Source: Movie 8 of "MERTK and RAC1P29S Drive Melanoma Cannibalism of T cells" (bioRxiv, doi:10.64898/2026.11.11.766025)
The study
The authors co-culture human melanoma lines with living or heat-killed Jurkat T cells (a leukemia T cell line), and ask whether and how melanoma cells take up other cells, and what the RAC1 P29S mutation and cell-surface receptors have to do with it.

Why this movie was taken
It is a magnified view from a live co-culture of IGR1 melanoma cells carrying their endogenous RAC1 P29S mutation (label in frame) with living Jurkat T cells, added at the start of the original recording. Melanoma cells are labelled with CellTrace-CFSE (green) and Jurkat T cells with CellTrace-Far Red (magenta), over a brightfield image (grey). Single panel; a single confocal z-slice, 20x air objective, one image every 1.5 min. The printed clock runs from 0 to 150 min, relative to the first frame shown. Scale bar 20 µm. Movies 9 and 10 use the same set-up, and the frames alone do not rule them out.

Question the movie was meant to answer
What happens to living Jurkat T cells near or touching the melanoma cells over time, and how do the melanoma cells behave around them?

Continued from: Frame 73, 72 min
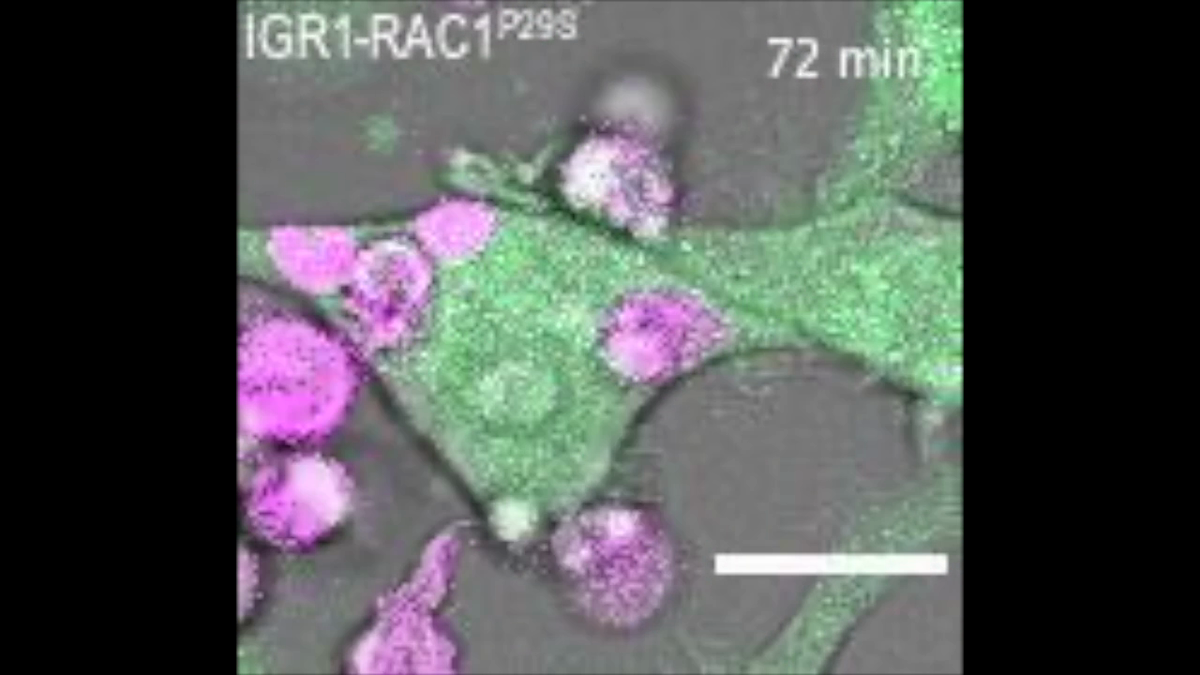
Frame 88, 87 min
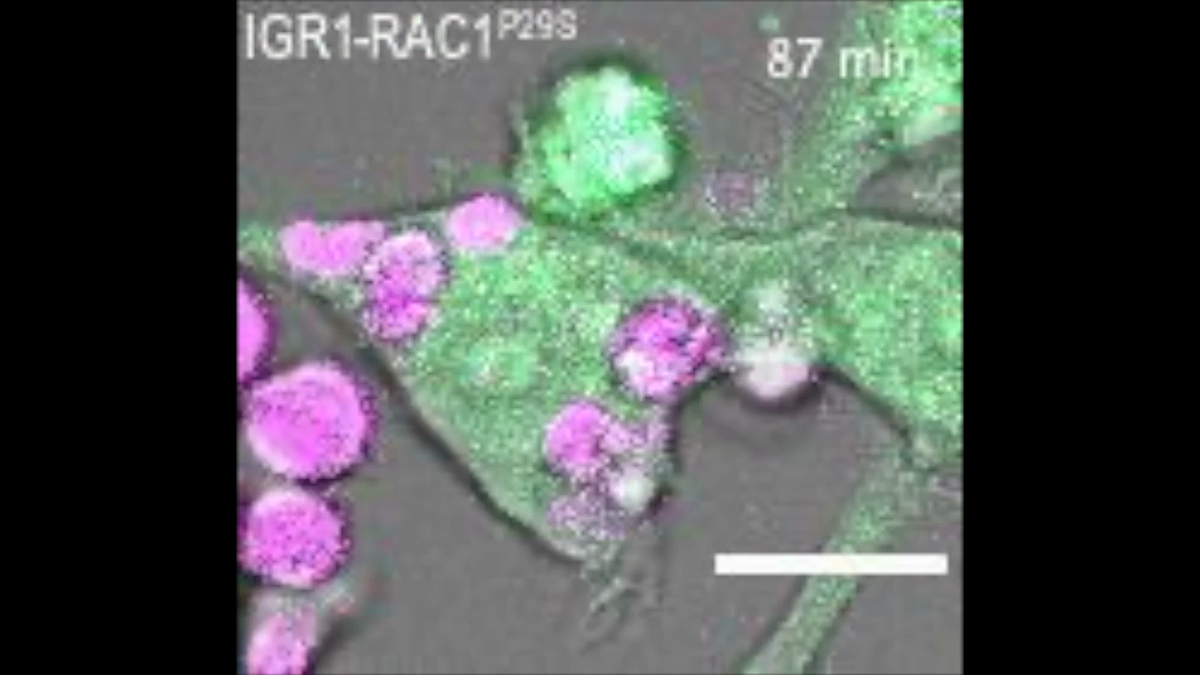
The melanoma cell appears to take in T cell material a second time, at its lower corner, and the target is the lobed, probably dying T cell that has rested there since about 63 min. At 78–79 min this T cell swings outward yet stays linked to the corner by a row of pale beads about 6–7 µm long, and by 81 min it is back against the edge. A pale body within the corner becomes Far Red-positive at 82–84 min while the round part stays outside. By 87 min this compact body, about 6 µm across, lies deeper, with patchy material behind it and membrane folds beyond. So a small piece leads the way in, which fits membrane wrapping after a tethered hold, but closure is unproven.

Another T cell flattens against the nearby margin at 76 min but has crawled off by 79 min, so contact alone again fails to ensure uptake. The T cell with the lobed front leaves the upper margin and crosses the bridge between 84 and 87 min, turning pale and blurred, so it passes over or under the melanoma cell without being taken in.

The first captured T cell regains Far Red across its pale interior, further favouring tilt over digestion. A rounded, lumpy, CFSE-bright cell, probably a detached or blebbing melanoma cell, drifts onto the upper margin.

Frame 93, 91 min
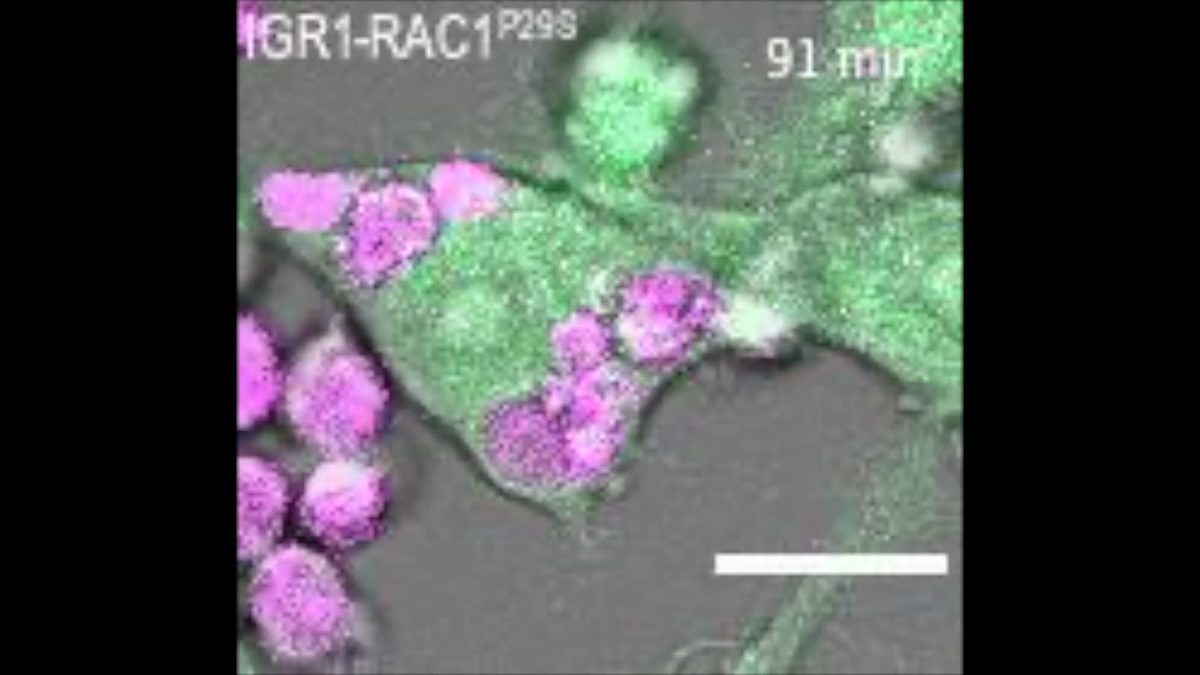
The melanoma cell now appears to have drawn the rest of the T cell material into its lower corner. By 88 min the patchy remnant and pale fragment have given way to a lobed Far Red cluster within the corner, and the membrane folds beyond are largely gone, leaving a smooth margin that is again pointed by 90 min. A thin CFSE-positive strip lines the outside of the cluster at 91 min, consistent with closure, although T cell material lying over the corner could look similar. This makes a merely partial uptake less likely.

The cargo is not uniform: a compact 5 µm body leads, moving about 3 µm nearer the body by the bridge, while a smoother, weaker body about 8 µm across stays behind with small dense lobes. The same round part and dense lobes were visible while the T cell was still outside, so it probably fell apart before entry rather than being pinched into pieces during it. Its weaker Far Red may reflect thinned or leaking contents.

Outside, the T cell that crossed the bridge lingers at its edge as a pale body. A round T cell nears the long margin, then narrows and extends a tapered tip, probably repolarizing rather than being captured.

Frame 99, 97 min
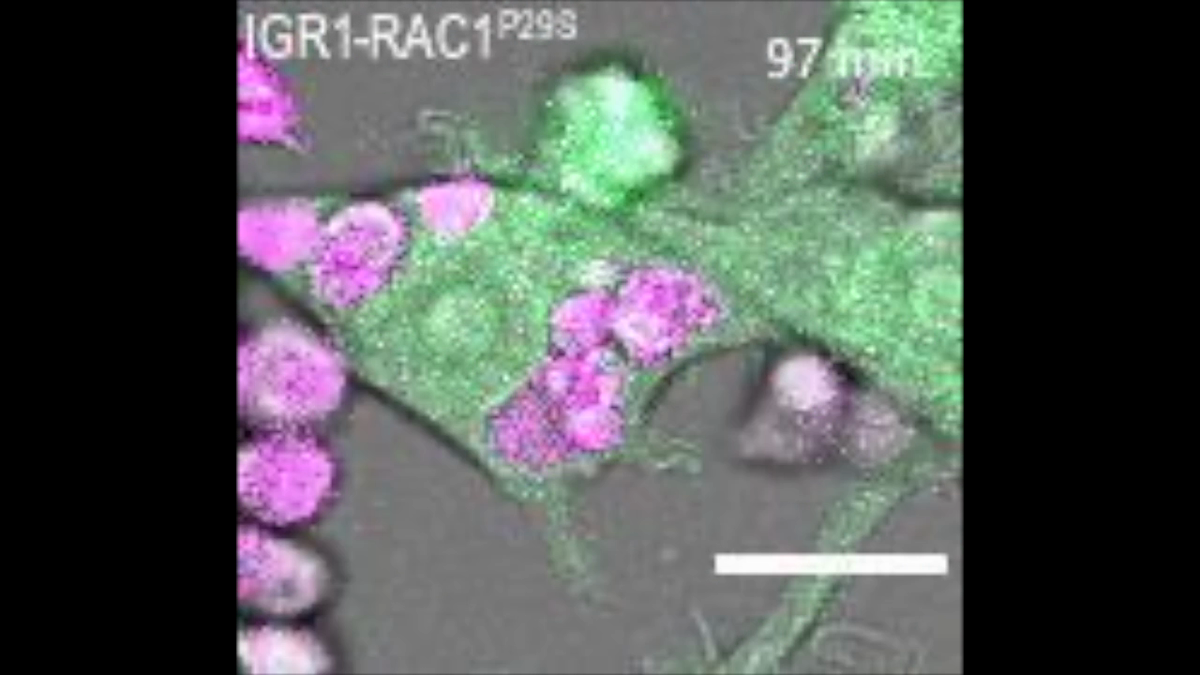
The melanoma cell gathers its newer cargo while still probing from the corner where it took that cargo in. The leading 5–6 µm body closes on the body near the bridge until they touch, with Far Red material trailing behind and CFSE-positive cytoplasm between the cluster and the margin. This supports the enclosure reading and fits vacuole transport by actomyosin or motors. The older trio shifts about 3 µm the other way, so the whole cargo is not flowing in one direction. A CFSE-positive tail about 10 µm long and side ruffles appear by 97 min, with no T cell at the tip. Actin-driven extension is plausible, but a change in depth may have exposed existing processes.

The T cell that crossed the bridge at 84–87 min, until now a pale, weakly Far Red body on its edge, slips off by 94–96 min and spreads into lobes. It had lain over or under the melanoma cell without being taken in, a warning that overlap is not uptake. A rounded T cell abuts the long margin yet stays outside.

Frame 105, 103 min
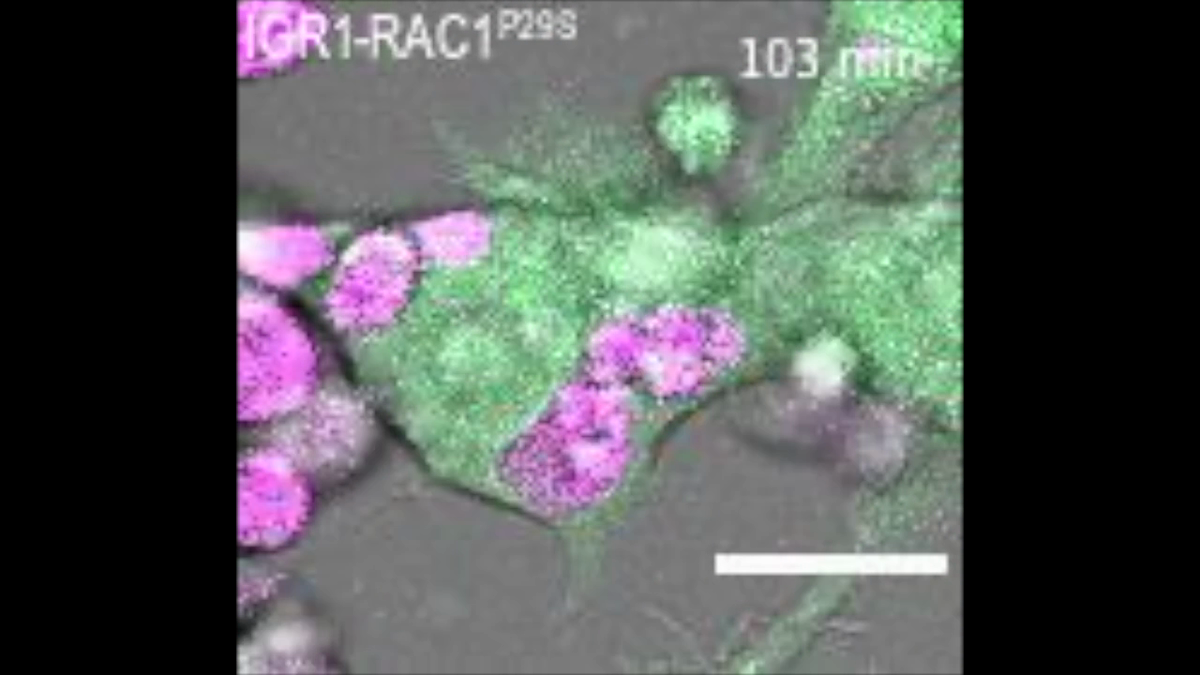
A rounded CFSE-labelled cell slides over the melanoma cell's upper margin and for a moment resembles cargo. It presses inward at 99–100 min, and by 102 min a rounded part about 8–9 µm across lies within the melanoma outline while a smaller, folded part stays outside; by 103 min the outer part is a separate sphere about 7 µm across, perhaps a pinched-off bleb. This looks like the earlier T cell squeezes. However, the inner part blurs as it crosses, and by 103 min its CFSE signal, much brighter outside, has fallen to that of the surrounding cytoplasm. It has therefore probably left the slice to lie over the melanoma cell rather than entering it. Uptake, re-spreading or fusion cannot be fully excluded, because both cells carry CFSE.

Beside it, curled ruffles open into a broad CFSE-positive fan by 103 min, fitting RAC1–Arp2/3 protrusion. The corner tail thins and lengthens at 99 min, then shortens. The melanoma body shifts about 3 µm toward that corner, carrying all its Far Red cargo; the corner cargo becomes more compact but stays labelled, with no clear digestion.

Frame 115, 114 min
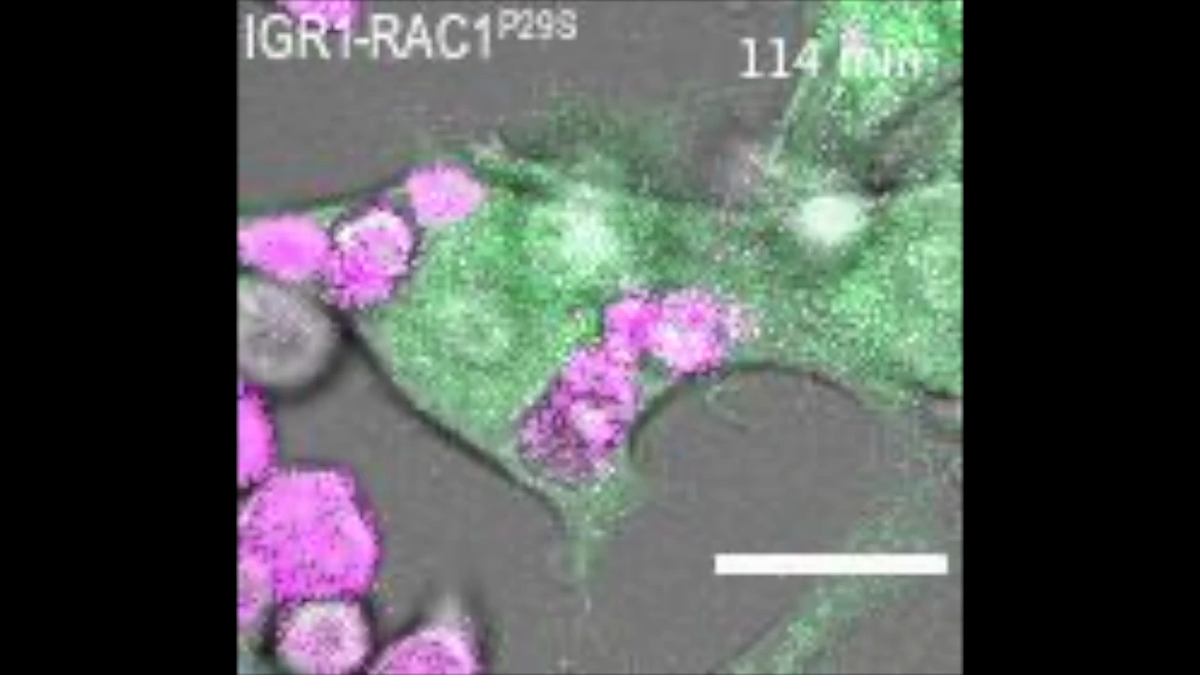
The melanoma cell holds on to its Far Red cargo while two cells lie over or under it. The outer CFSE-positive sphere leaves the margin by 105 min, and a defocused outline then appears nearby, probably the same body drifting off. The inner part stays as a bright, blurred spot of about 5–6 µm, with less CFSE signal than the cytoplasm around it. That fits an out-of-focus cell acting as a lens, not a CFSE-rich cell held in the plane. A similar spot crosses the bridge by about 12 µm between 106 and 114 min: the T cell that had slipped off beside the bridge is probably crawling back over it, at first trailing faint Far Red lobes.

The corner cargo moves about 3 µm toward the melanoma body as the corner draws in, leaving a thin thread, a retraction fibre or a slender protrusion. One older body moves about 4 µm outward with the rising upper margin, so local cortical movement may carry it. A T cell presses the long margin, forms a tapered rear by 111 min and backs off about 6 µm, without being taken up.

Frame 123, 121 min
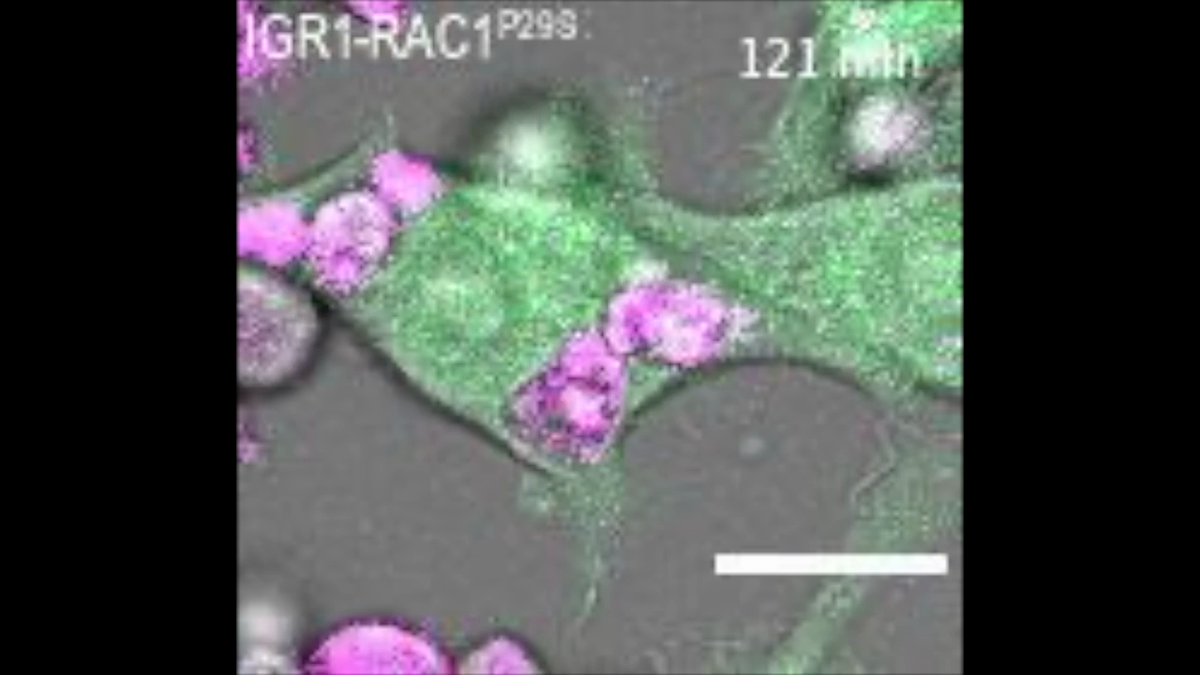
The overlying CFSE-labelled cell comes back to the melanoma cell's upper edge. The bright, blurred spot inside the outline moves about 8 µm outward from 114 min, and by 118–121 min it is a rounded body with a dark halo straddling that margin. A cell lying on top would do this, though release of a partly enclosed one is possible. The bridge spot likewise travels about 9 µm onto the neighbouring CFSE-labelled cell and becomes Far Red-tinted, supporting a crawling T cell.

The T cell cargo behaves differently: it stays labelled within the outline as the cell reshapes. The older trio moves 2–3 µm outward, while the corner cargo shifts about 2 µm inward as thick cytoplasm withdraws, leaving a faint tail.

A 4 µm CFSE-positive sphere, probably a shed bleb or fragment, drifts in at 118 min; a similar body touches the corner at 121 min. T cells outside ruffle, elongate and leave without being taken up.

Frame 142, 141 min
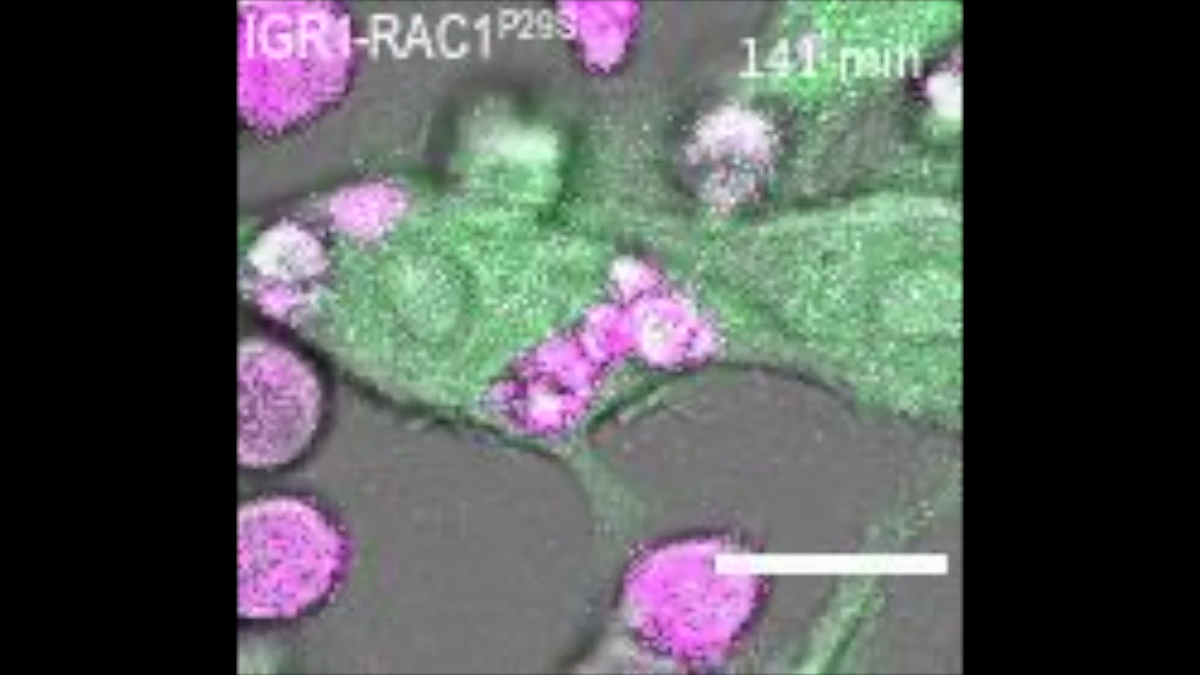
The first captured T cell may now be breaking down inside the melanoma cell. From about 127 min its Far Red retreats to one end, leaving a pale, granular body about 6–7 µm across, while the older body beside it stays strongly labelled, so general bleaching is unlikely. The other older body passes out of the field by about 132 min as the melanoma cell shifts. Leakage or phagosome digestion would fit the loss, but earlier Far Red losses reversed, so tilt or refocusing remains possible. The corner cargo tightens into a beaded chain reaching the body near the bridge, and a pale spot above it becomes Far Red-positive, suggesting fragmentation or a changed depth.

The corner tail thickens, meets an arriving 12 µm T cell at 132 min, and bends with it as the T cell shifts about 8 µm along, without enclosing it. It is therefore a live, adhesive protrusion rather than only a passive thread. Thin CFSE-positive lamellae spread into the notch above the bridge, fitting RAC1-driven actin growth, while the rounded CFSE-labelled cell still straddles the upper margin, not swallowed.

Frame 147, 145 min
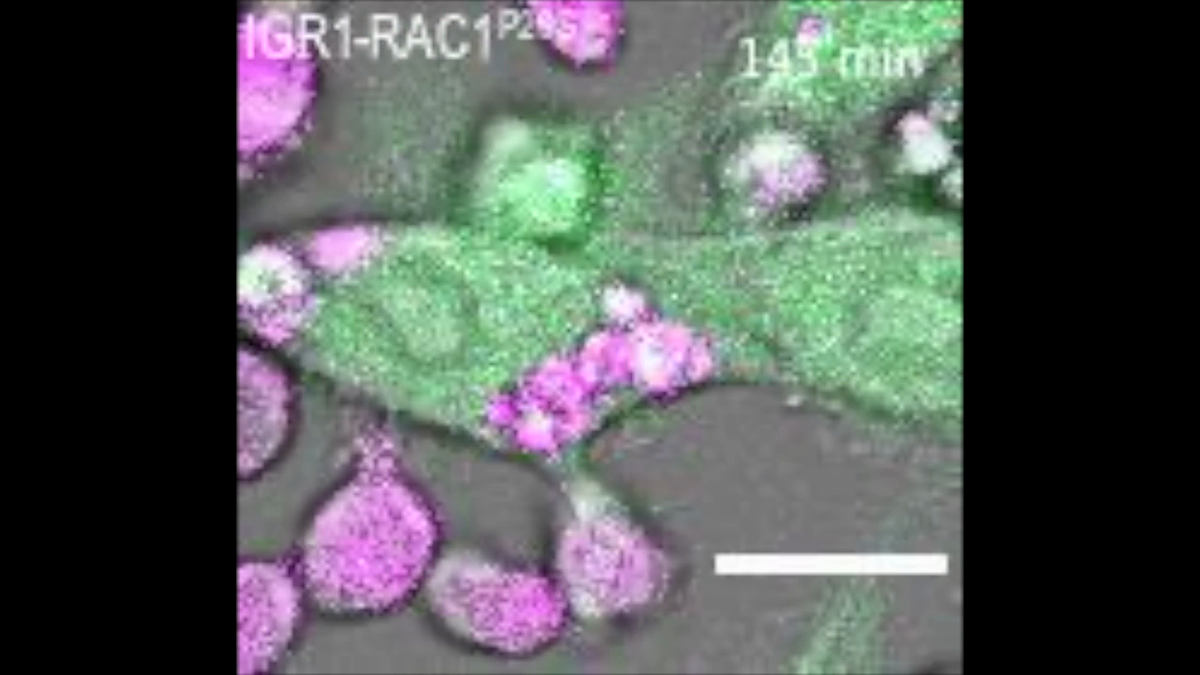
The melanoma cell now holds one T cell very close to the corner where it took in earlier cargo. The T cell on the corner tail swings with it, then between 144 and 145 min moves about 3–4 µm toward the corner. The CFSE-positive tail visibly shortens, with a pale lobe at the join. Tail retraction could reel the T cell in, or the T cell could be climbing the tail; its weaker Far Red suggests it is leaving the focal plane. No CFSE-positive rim surrounds it, so this is not yet engulfment.

A second T cell breaks its round shape by 142 min, sends out a pale protrusion and crawls about 8 µm. A small knob settles by the long margin and stays near there as the body draws away into a pear shape, which suggests an adhesive tether made by the T cell.

Inside, Far Red speckles partly return across the first captured T cell, again weakening the breakdown reading. The corner cargo stays a labelled, beaded chain.

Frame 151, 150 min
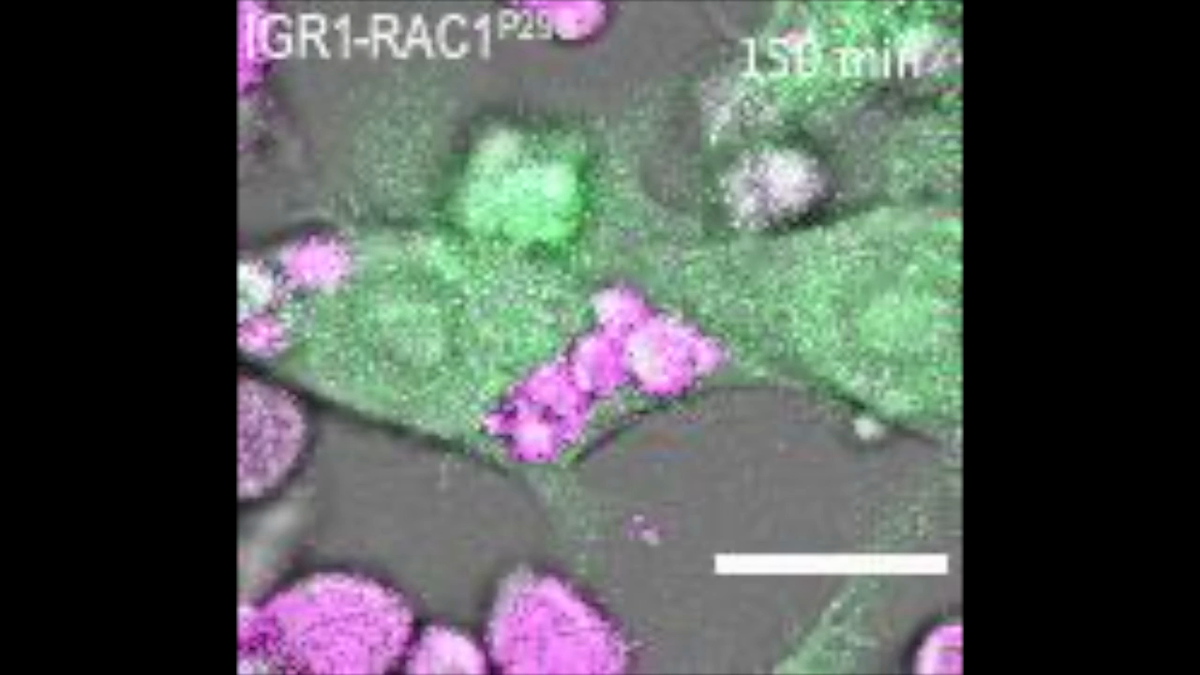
The melanoma cell fails to keep the T cell on its corner tail, so the approach at 145 min was not the start of engulfment. By 147 min the T cell has pulled about 4 µm away, drawing the CFSE-positive tail out to about 8 µm and narrowing to a point where they join, which shows adhesion under tension. By 148 min it has let go and rounded up, and it stays off the tail at 150 min. The tail persists as a faint fan, with tiny Far Red specks nearby that could be torn-off membrane. The pear-shaped T cell also loses its tether to the long margin and rounds up several micrometres away.

The internal cargo stays put. The corner chain remains brightly labelled, and the pale spot above it becomes Far Red-positive again. The first captured T cell is now cut by the field edge; its pale part and the Far Red patch beside it, present since about 132 min, can no longer be judged as a whole, so its fate stays open. The clip therefore ends with the corner cargo apparently retained without clear digestion, while external contacts stay reversible.

